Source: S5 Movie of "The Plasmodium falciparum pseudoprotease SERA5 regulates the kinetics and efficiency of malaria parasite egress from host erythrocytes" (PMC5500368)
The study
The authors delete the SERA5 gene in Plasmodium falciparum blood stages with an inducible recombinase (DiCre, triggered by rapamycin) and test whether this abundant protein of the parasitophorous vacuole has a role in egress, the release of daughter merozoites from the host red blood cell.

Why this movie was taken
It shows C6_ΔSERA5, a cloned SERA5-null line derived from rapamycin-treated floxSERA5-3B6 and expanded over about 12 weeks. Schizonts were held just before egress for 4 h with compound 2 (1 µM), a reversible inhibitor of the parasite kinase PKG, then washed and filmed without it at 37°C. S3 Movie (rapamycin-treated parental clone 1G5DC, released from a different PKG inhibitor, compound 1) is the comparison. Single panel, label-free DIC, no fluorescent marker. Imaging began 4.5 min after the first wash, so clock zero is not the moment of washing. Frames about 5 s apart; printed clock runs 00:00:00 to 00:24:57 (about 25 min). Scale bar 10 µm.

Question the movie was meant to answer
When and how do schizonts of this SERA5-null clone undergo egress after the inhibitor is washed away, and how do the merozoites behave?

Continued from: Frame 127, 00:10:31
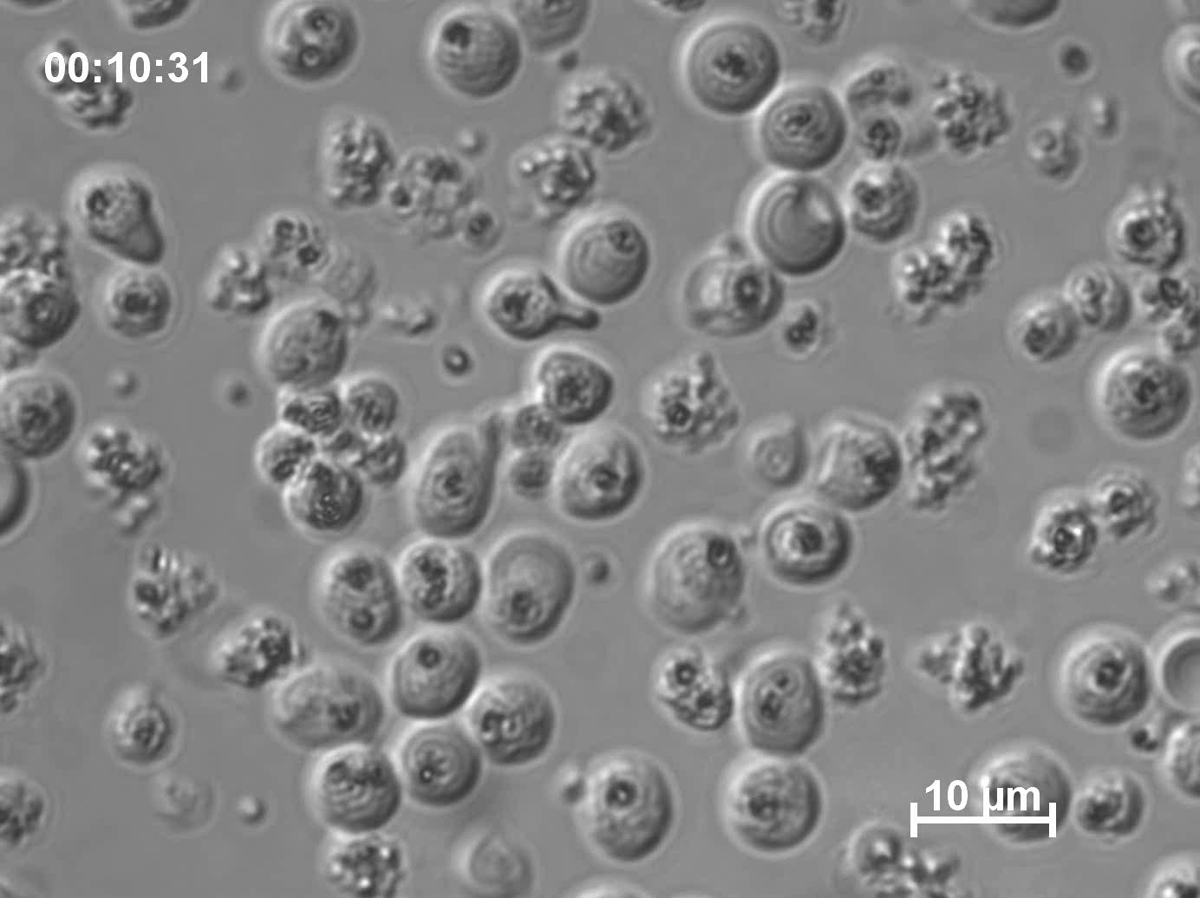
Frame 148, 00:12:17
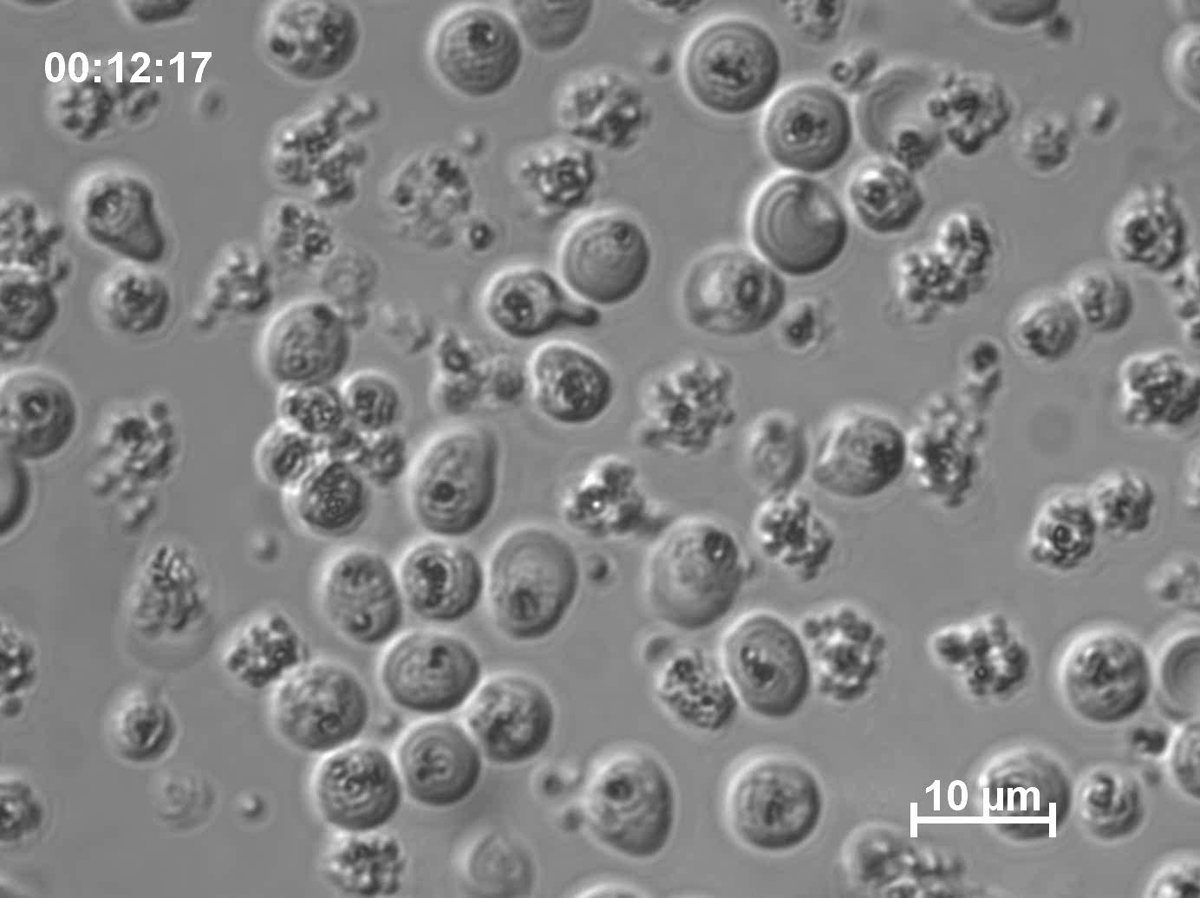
Egress picks up again, with three resident schizonts losing their smooth host envelopes about 16 to 17 min after the first wash. The one in the middle of the close-up is enclosed until 00:11:31 and a merozoite cluster by 00:11:36. The large right-hand one follows by 00:12:01, then the one with a ring-like centre, right of the pale granular cell, by 00:12:17. The last one loses its sharp shading 5 s before its envelope goes, as a host cell would if its membrane leaked haemoglobin just before tearing, though a focus change could look similar. Adjacent schizonts stay intact, so each parasite seems to follow its own delay after PKG release rather than being triggered by its neighbour.

All three broods stay close to where they ruptured. Around the first, a few small bodies lie nearby, possibly merozoites that got free, while the rest remain bunched. The far-left cluster and its tail widen slowly, consistent with tethers yielding gradually.

The pale upper-right cell keeps its thin rim and faint shading while the granular body on it shifts toward the edge. That body lies on or beside the red cell rather than being a brood seen to leave it.

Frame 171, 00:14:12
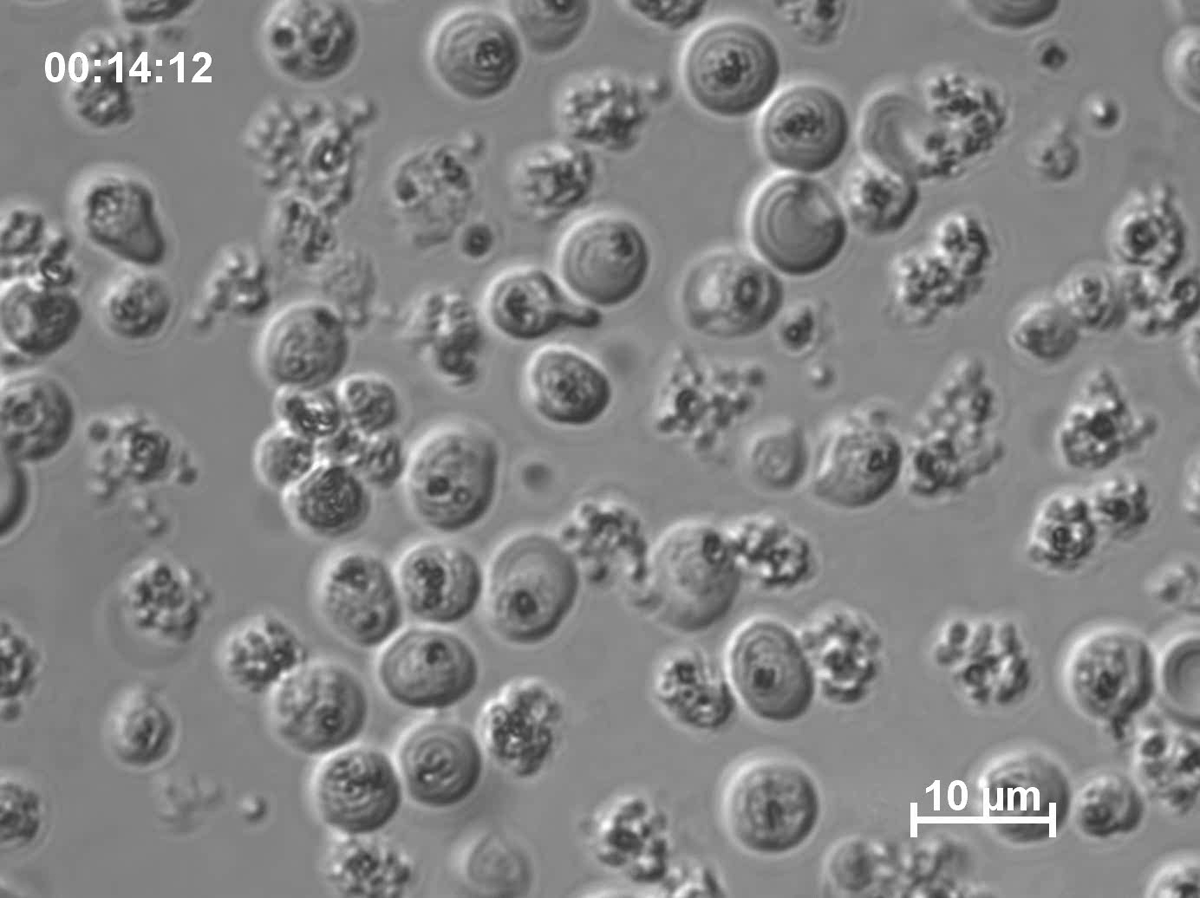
Two more resident SERA5-null schizonts egress, about 18.4 to 18.7 min after the first wash, and a third probably does at the right edge, so the tail of PKG-released egress continues. The large oval one low in the field, below the central cells, keeps its smooth envelope until 00:13:47 and is a bare merozoite cluster by 00:13:52. At the right edge, a cell cut off by the border is replaced by bunched merozoites by 00:14:07. The right-hand member of the lower chain follows by 00:14:12, while the cells it touched stay enclosed, again arguing for independent timing.

The two broods fully in view remain bunched where they ruptured. Older clusters loosen over minutes: the upper-left group spreads into a looser sheet, the central one gains gaps, and the far-left one has a few merozoites set apart. This suggests that tethers weaken gradually, or that merozoites sink onto the glass and spread. The loosening is partly offset by recapture, as small bodies drift into the elongated cluster beside the angular schizont. Adhesion after release therefore contributes, and its dependence on SERA5 remains untested.

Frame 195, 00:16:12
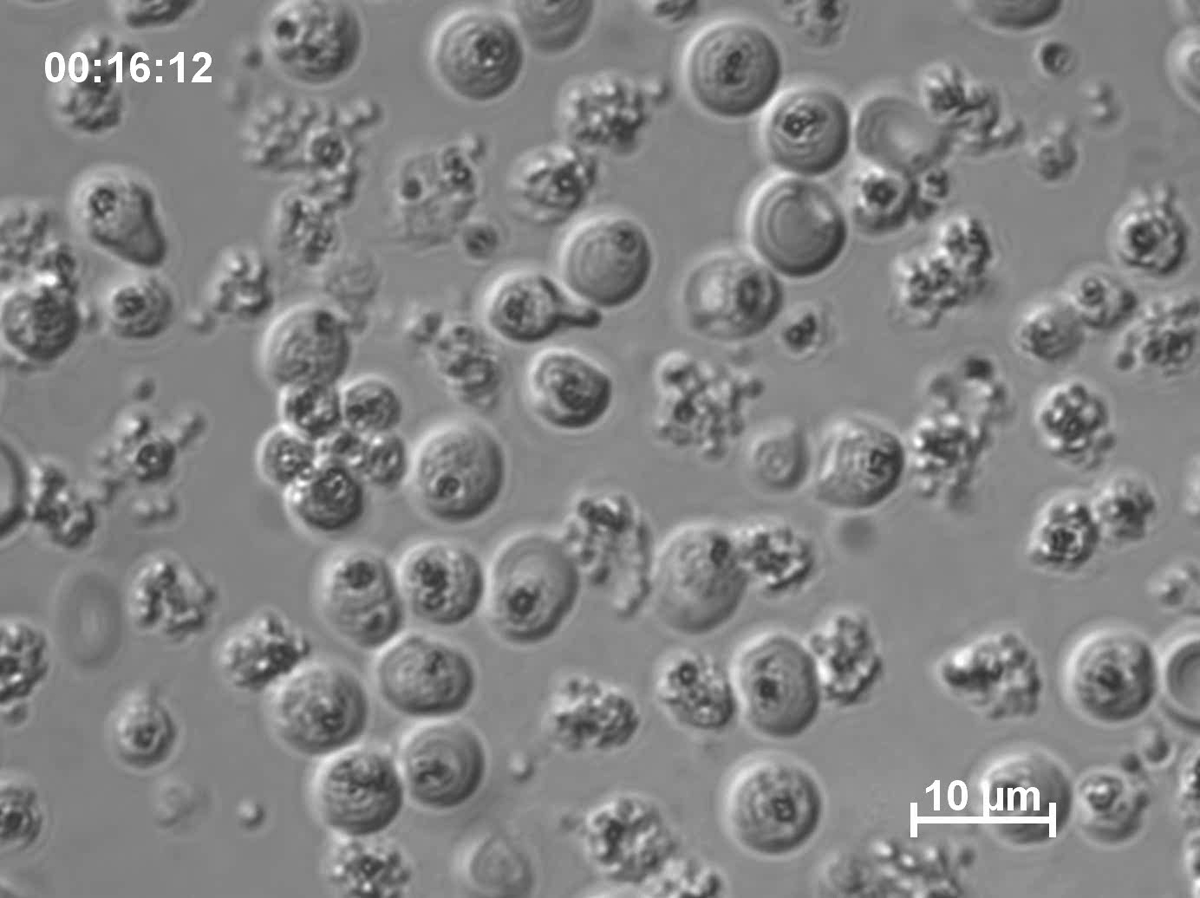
Egress has slowed to one event in these two minutes. The SERA5-null schizont at the left edge keeps a smooth envelope and its haemozoin until 00:14:47, and by 00:14:52 merozoites lie bare there, about 19.4 min after the first wash; the cells it touched stay in place. Most remaining schizonts, including those in the lower chain, stay enclosed, so they are either slow to recover from the PKG block or not competent to egress.

The brood recently released from the lower chain drifts about 5 µm from its neighbours as a unit, showing firmer attachment among merozoites than to adjacent cells. Older clusters do not all loosen: the one right of the angular schizont becomes rounder and tighter, which weakens my view of steadily yielding tethers, since rotation or re-adhesion also alters spread.

At upper right, the granular body that lay on the pale red cell shifts off it, exposing more of a smooth, empty disc that has looked equally faint from the start. At left, a fainter, empty outline is a better candidate for a host membrane that has lost its haemoglobin, although its parent cell is unknown.

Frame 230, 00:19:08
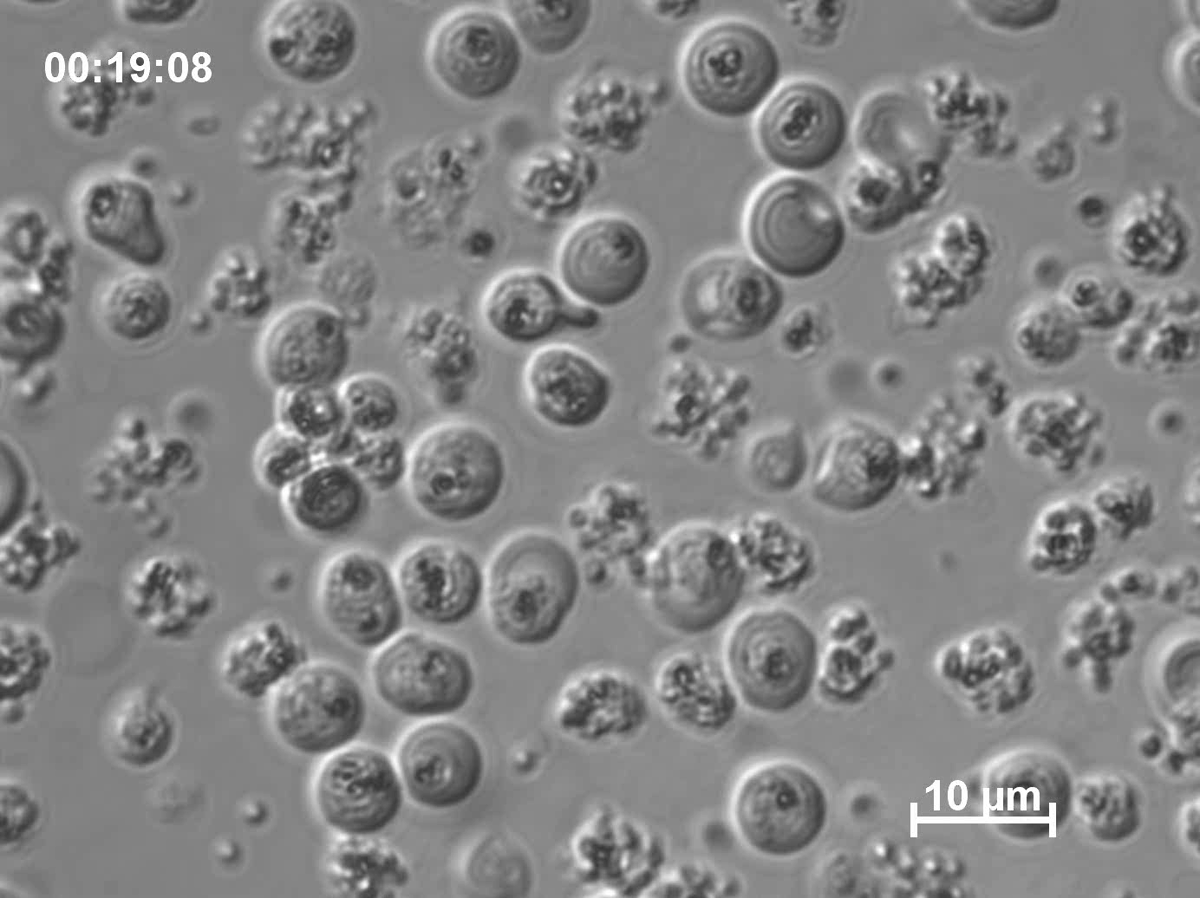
One more SERA5-null schizont clearly egresses, about 21.2 to 21.7 min after the first wash, so PKG-released parasites are still reaching rupture, though rarely. The schizont beside the right-edge cell keeps its smooth envelope at 00:16:42; by 00:17:12 a bare merozoite cluster lies about 4 to 5 µm away. The displacement fits recoil or outward pressure at host membrane rupture, although drift could contribute. This brood opens more than many: a few merozoites trail to one side, then form a loose string next to the cluster by 00:19:08. Partial separation is therefore possible without SERA5.

The older rosette above it widens by 00:16:42 and stays spread, showing that loosening can be fairly quick, while its paired neighbours remain compact. Tethering probably differs between broods.

The pale outline at left broadens and almost vanishes, as a haemoglobin-depleted ghost would on turning face-on. Most remaining schizonts stay enclosed, so some may never recover competence to egress.

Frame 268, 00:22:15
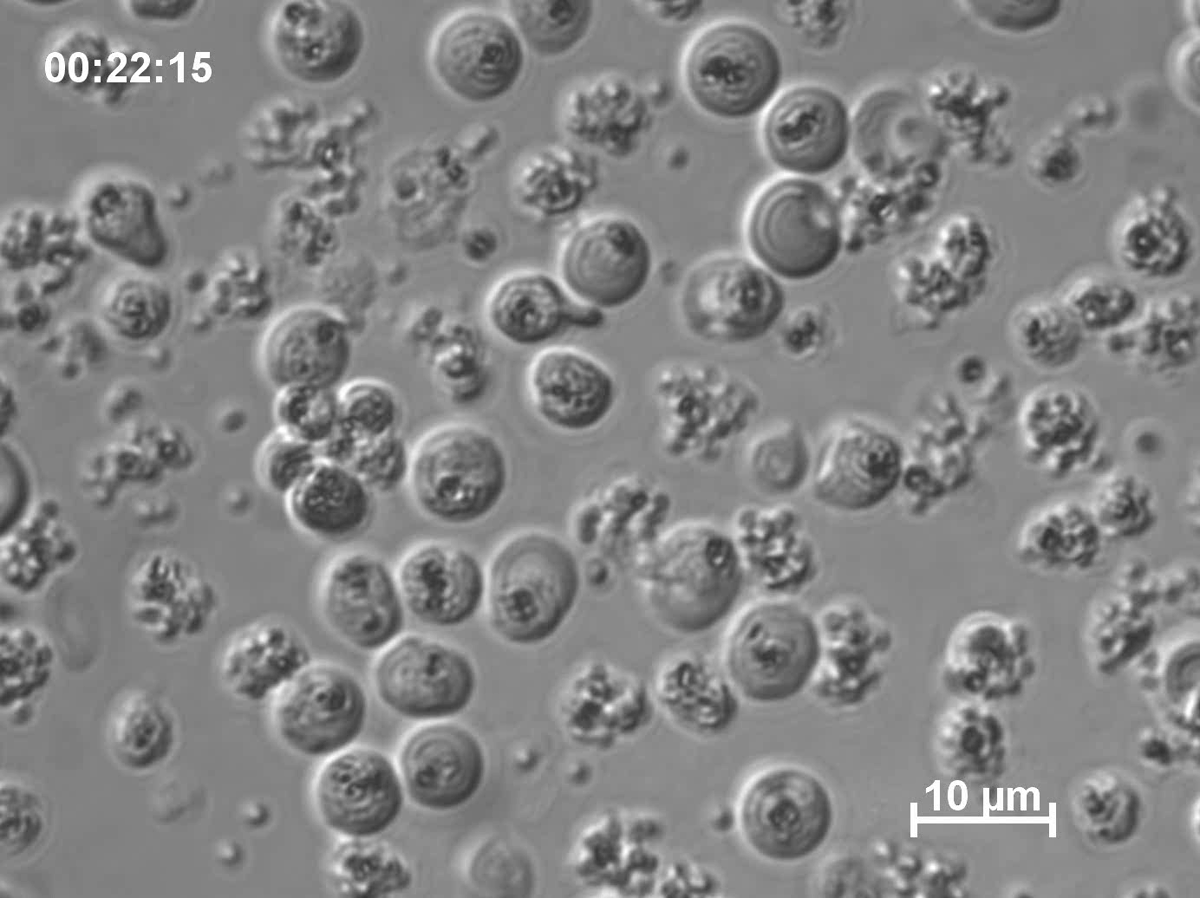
Egress briefly picks up again, with three resident schizonts rupturing about 23.7 to 25.1 min after the first wash, so some SERA5-null schizonts were only slow, not permanently incompetent. A left-edge schizont loses its envelope by 00:19:13, leaving merozoites there. The schizont at the scale bar is enclosed until 00:19:38 and is a bare merozoite cluster by 00:20:13. That brood then travels several micrometres as a unit by 00:20:43 and stays against an older cluster, so contact between broods adds to clumping after release.

The third is the small round schizont with a dark, ring-like centre beside the pale upper-right cell. It keeps its smooth host outline until 00:20:33, turns granular by 00:20:38 and spreads into loose merozoites by 00:21:12, more openly than most broods, so tethering varies between them. The pale red cell it touched is unaffected.

Near the right edge, an elongated cluster becomes rounder by 00:21:46, showing that loosening is reversible. The left ghost narrows to a thin outline, consistent with a collapsed membrane turning edge-on.

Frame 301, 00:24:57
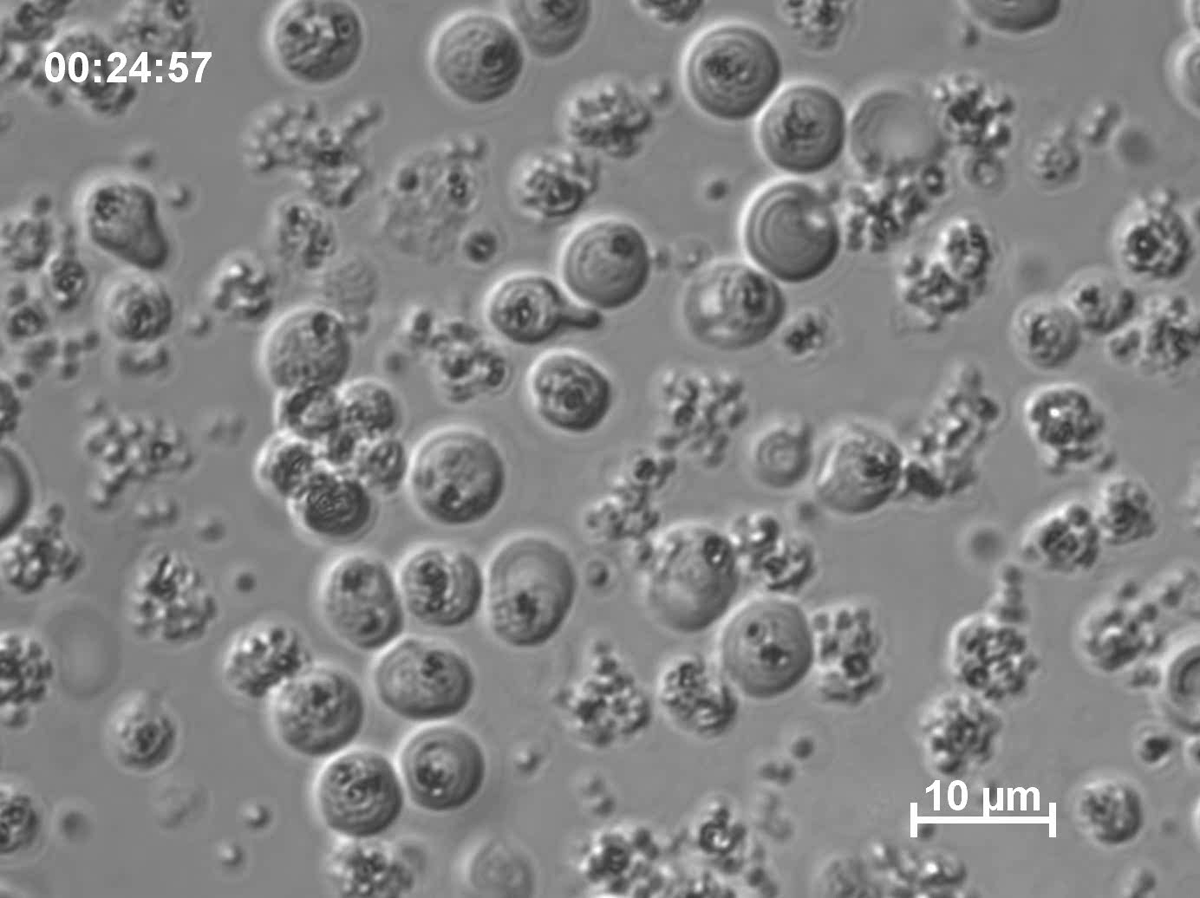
At least one more SERA5-null schizont egresses, about 27.4 to 27.5 min after the first wash. The large one left of the scale bar keeps its smooth, round envelope until 00:22:55. At 00:23:00 its merozoites are pouring out of one side while a pale round outline still marks the host cell; 5 s later that outline is gone. The host membrane therefore opened on one side and lost its contents before it collapsed. The brood leaves a string of small bodies and merozoites a few micrometres away. Most end up bunched against an older cluster, although several merozoites stay apart, so separation is partial.

Recapture continues: drifting bodies attach to the upper cluster of the pair above the scale bar after 00:23:39 and form a short string. The compact cluster below the upper-centre schizonts loosens by 00:23:39. The left ghost broadens again, supporting a turning, haemoglobin-depleted membrane.

Many schizonts, about as many as have been seen to rupture, remain enclosed at about 29.5 min. Without SERA5, this clone can still rupture host membranes abruptly, but asynchronously and with merozoites largely clumped. Whether egress is early or dispersal abnormal has to be judged against SERA5-expressing parasites. S3, the parental clone with SERA5 intact, is such a control, although it was released from a different inhibitor.

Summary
Mature *P. falciparum* schizonts restart egress once compound 2 is washed off PKG. From other work, PKG releases SUB1 into the vacuole; the PV membrane then breaks and the host membrane becomes leaky, and SERA6-dependent cutting of the host skeleton soon ruptures it [PMC8167364]. DIC mainly resolves the last step, though merozoites suddenly standing out inside the host cell can mark PV membrane rupture.

Some broods were free before filming. The first resident schizont ruptured by 00:00:45, about 5¼ min after the first wash, a second by 00:03:25, and nine more between 00:04:05 and 00:08:06. About thirteen others followed singly or in small groups, the last clear one at 00:23:00 (27.5 min). Roughly 25 cells with haemozoin were still enclosed at 00:24:57.

Most ruptures took one 5 s step in a smooth host cell while touching neighbours stayed intact. Visible merozoites inside a persisting rim came first only rarely (for about 15 s before 00:04:35). Most broods stayed bunched, about 5 to 8 µm across after half a minute. Some later loosened, whereas others tightened, recaptured drifting bodies or met another brood.

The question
Largely answered. The SERA5-null clone can rupture its host cells, so SERA5 is not absolutely required for this step. Egress is asynchronous, spanning about 5 to 27.5 min after the first wash, with its clearest concentration before 13 min. Merozoites emerge as cohesive clusters; 00:12:17 and 00:24:57 show many, with limited separation in some.

The study's other movies supply the control. In S1, same inhibitor and same start time, mock-treated schizonts show individual merozoites within a whole host cell, in some for minutes, before rupture; the first ruptures come about 5 min into filming, and a brood can spread to about 15 µm within 15 s. SERA5-null cells beside them form clusters within the first minute. S3, the SERA5-expressing parental clone released from compound 1, also scatters single merozoites, from about 12 min. Against these, C6 egress starts early, mostly without a visible intravacuolar release stage, and disperses poorly. Host rupture before the PV membrane has opened fully would explain all three, but no membrane marker shows that here. C6 has no control in its own field, egress before filming was missed, and drift and recapture inflate clusters.

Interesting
1. Schizonts round up well before rupture. The angular one at upper right is nearly circular by 00:05:46 and ruptures at 00:08:06. The oval cell beside the central aggregate (00:02:05) rounds between about 00:10 and 00:16 yet is still enclosed at 00:24:57, so rounding does not commit a cell to rupture soon. Settling or tilt could mimic it. Moderate confidence. Test: measure cell volume alongside a PV membrane reporter.

2. The central aggregate's smooth-rimmed bodies stay compact from 00:02:05 to 00:24:57 while free broods nearby loosen. They may be parasites still within a PV membrane, arrested or dead. Low confidence. Test: PV membrane and host membrane markers, a viability dye, and electron microscopy.

3. One host membrane is caught emptying: at 00:23:00 merozoites leave by one side while a pale outline remains, gone 5 s later. The faint empty outline at left may be a similar remnant that lasts. The pale upper-right cell is not evidence of lysis, as it was equally pale in the first minute. Moderate confidence in one-sided emptying, low in mechanism. Test: faster imaging with spectrin and membrane staining, plus phalloidin entry, in null and SERA5-expressing parasites.

